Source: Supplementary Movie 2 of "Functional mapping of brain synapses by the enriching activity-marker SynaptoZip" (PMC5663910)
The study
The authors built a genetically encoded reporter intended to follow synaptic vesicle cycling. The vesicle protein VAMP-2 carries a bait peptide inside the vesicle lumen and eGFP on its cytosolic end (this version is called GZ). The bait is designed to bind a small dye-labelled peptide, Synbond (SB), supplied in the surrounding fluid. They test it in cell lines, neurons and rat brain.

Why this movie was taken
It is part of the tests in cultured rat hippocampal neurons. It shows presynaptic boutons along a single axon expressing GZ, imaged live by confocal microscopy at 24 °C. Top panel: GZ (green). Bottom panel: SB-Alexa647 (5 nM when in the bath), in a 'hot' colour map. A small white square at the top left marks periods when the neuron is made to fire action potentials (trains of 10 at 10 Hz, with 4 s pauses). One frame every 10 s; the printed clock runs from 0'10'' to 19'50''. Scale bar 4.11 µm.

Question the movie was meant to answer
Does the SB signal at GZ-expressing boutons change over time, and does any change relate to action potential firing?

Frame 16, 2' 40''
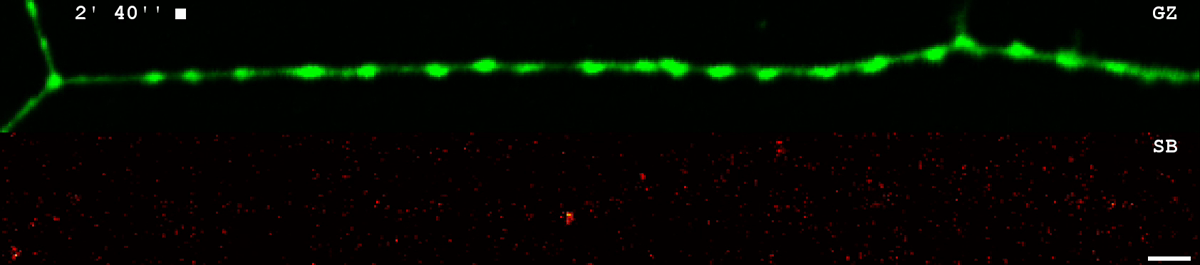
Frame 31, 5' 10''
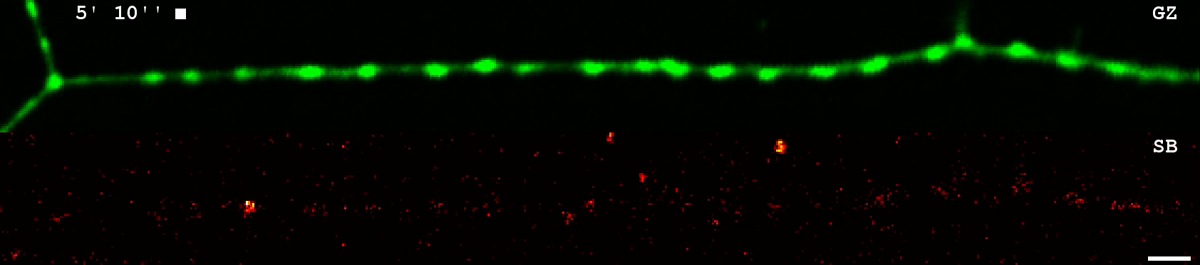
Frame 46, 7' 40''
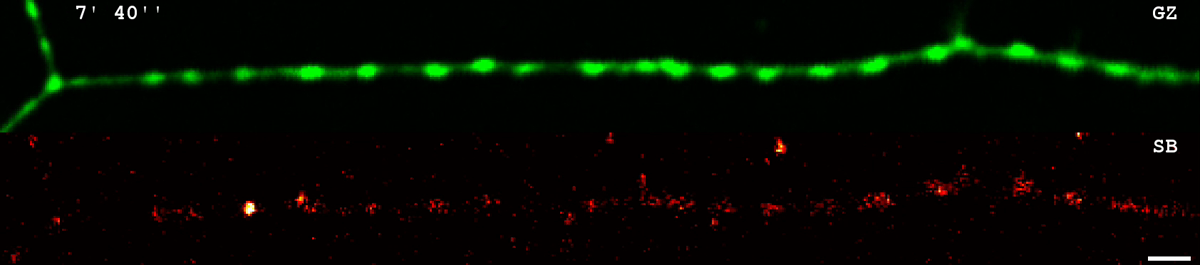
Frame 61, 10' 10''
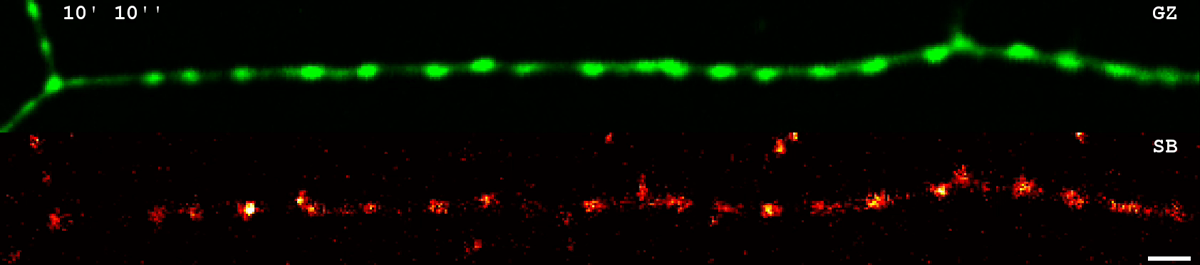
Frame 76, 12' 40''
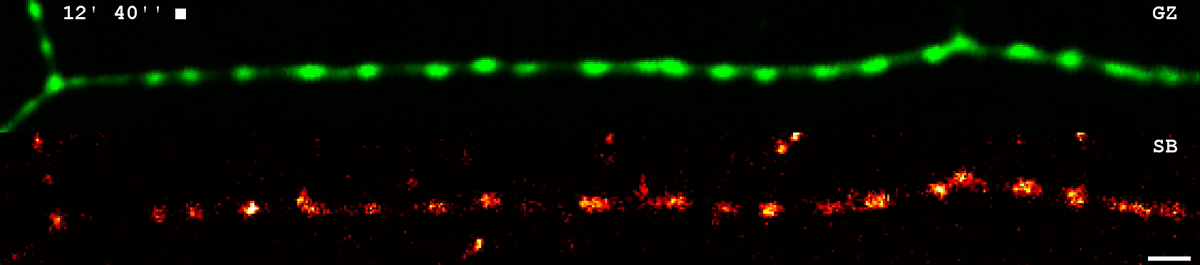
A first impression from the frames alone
A thin SB-positive process perpendicular to the axon appears, joins it, then shortens. Seen: a faint SB spot about 2 to 3 µm off the axon is present by about 2'20''-2'40'', before the axon itself carries SB. By 7'40'' it is a narrow line reaching down to one bouton of the cluster, giving an L-shaped signal. By about 13' and later only a short stub remains. No matching GZ process is visible. Inference: it could be a filopodium or thin side branch with little GZ but well exposed bait, whose material returns to the bouton, or a crossing neurite or dendrite that binds SB. I had lumped such signals with stuck dye, but a line that connects and then shortens is not typical of static debris.

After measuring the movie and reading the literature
Dye line beside axon, probably unlabelled neighbour
One thin dye-positive line appears beside this axon, joins it and then looks about 1 µm shorter, but no reporter protein can be detected in it and its far end fades in place, so it is more likely dye held by an unlabelled neighbouring structure than a process of the axon pulling back into a bouton.

One event was checked: one line, on one axon, in one movie. No other available movie can repeat it. Nor can its cause be tested here, because there is no z-stack, membrane marker, unfiltered GZ or bait-free neuron.

What is seen matches the first reader. An SB spot appears about 2.7 µm off the axon by frames 11-20, far above control boxes and before the axon there is labelled. The gap fills over frames 45-50. From about frame 83 the upper edge moves about 1 µm towards the axon. Fig. 2e of the paper shows the same line and stub without comment.

The inference of a GZ filopodium or branch returning material to a bouton is not supported. GZ at the line does not exceed 21 control columns (2.31 against 2.28 ± 0.22). The far end is labelled first, and it fades before the edge moves. Three of three dim structures that do show GZ carry little SB, so a process with still less GZ would not be expected to carry this much. SB without GZ is common beside this axon: in 0 of 11 comparable persistent off-axis objects does GZ exceed its controls; five more could not be compared. DIC of a similar culture in Fig. 3a shows many unlabelled neurites. I therefore favour SB held by an unlabelled neighbouring structure, about 70%. Which structure is inference.

Several measurements limit this. Only 5 of 16 off-axis objects lose at least half their signal, so fading is not a general property, and just one fades as strongly as the tip. Thin GZ branches dim during the movie, suggesting focus change, and their brightness follows the tip over frames 31-119 (r 0.85, 0.58), but after frame 76 it runs opposite (r -0.58, -0.76). Focus drift is at most a partial cause. The axon segment under the line gains 2.93-fold, the highest of 11 segments, though two others reach 2.8-2.9 without any line. Transfer is thus neither shown nor excluded. The GZ black level is unknown, and Kalman filtering blurs timing.

The nearest opened paper on process dynamics, PMC13715708, reports activity-driven presynaptic filopodia growing out of labelled boutons; that signature is missing here. What remains new is an unremarked detail in a published figure, with little biological reach. Its practical use is a reminder that SB signal in this field also occurs off GZ, so measurements should be restricted to GZ boutons, as the authors did.

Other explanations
1. Filopodium or side branch of the GZ axon that extends and retracts, about 10%. For: touches the axon, at an angle, during an experiment with firing; such filopodia are published (PMC13715708). Against: no GZ, far end first, gap fills together, tip fades before the edge moves; dim GZ structures here carry little SB (3 of 3).
2. Material passing from the line into the axon or bouton, about 8% (overlaps 1; my first report dismissed this too firmly). Not excluded: from frames 65-70 to 111-119 the axon segment under the line gains 2.93-fold, the highest of 11 segments (other 10: 0.68-2.88, median about 2.2). Summed loss from the line (about 12,000 units, from box means) is similar to the summed gain below it (about 11,000). Against: 2.88 and 2.81 occur without any such line, and SB rises along most of the axon, so this is not specific evidence of transfer.
3. Stuck static debris, about 15% (a subset of the best explanation). For: fixed lateral position; an off-axis spot (x 567) is present at frame 1. Against: shape changes from spot to line to stub.
4. Focal plane sweeping an oblique neurite, about 15% (overlaps). For: brightness peak moves from far end to middle; axon GZ contrast falls 1.28 to 1.09 over frames 71-110. Against: points (a) and (b) above.
5. Field drift, noise or compression, about 2%. Drift below about 0.6 px for the field, below 2 px locally; the line is in Fig. 2e.

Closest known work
Source, PMC5663910 (opened): Fig. 2e shows this very line, uncommented.
PMC13715708 (opened, passages): activity-driven presynaptic filopodia that extend, carry vesicles and retract; 44% of responsive boutons at 600 APs, 40 Hz. Same: hippocampal boutons, thin protrusions during firing. Differs: they grow out of a labelled bouton; here the far end is labelled first and no vesicle-protein signal is detected.
PMC10657820 (opened, passages): recycled vesicles exchanged along axons; not off-axis.
PMC3197663, PMC7578807 (not opened, abstracts only).
Left as new: only a description of one uncommented line; no new mechanism is supported.

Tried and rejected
Lateral drift as the cause: too small. Growth from tip or axon: the gap fills together within the filter's resolution. GZ at high gain: finds branches and a dim spot elsewhere, nothing here. GZ deviations that go against me: 2.52 vs 2.31 ± 0.36 (frames 47-58) and 3.01 vs 2.63 ± 0.54 (101-119), both within control spread. The prediction of 160-770 GZ units from the bouton ratio is rough because of unknown offsets and is no longer used as a main argument. My first claim that focus drift contributes at 60% was lowered after the count (5 of 16) and the correlation test. My first claim that bouton gain disproves transfer was withdrawn, because the site ranks first of 11. Automatic census: 59 objects, mostly single-bin noise; 16 persistent ones were re-measured by fixed boxes, chosen by me, some with modest peaks (39-77) in those boxes. Vertical stretching as a scan artefact: 47% taller than wide, rejected.

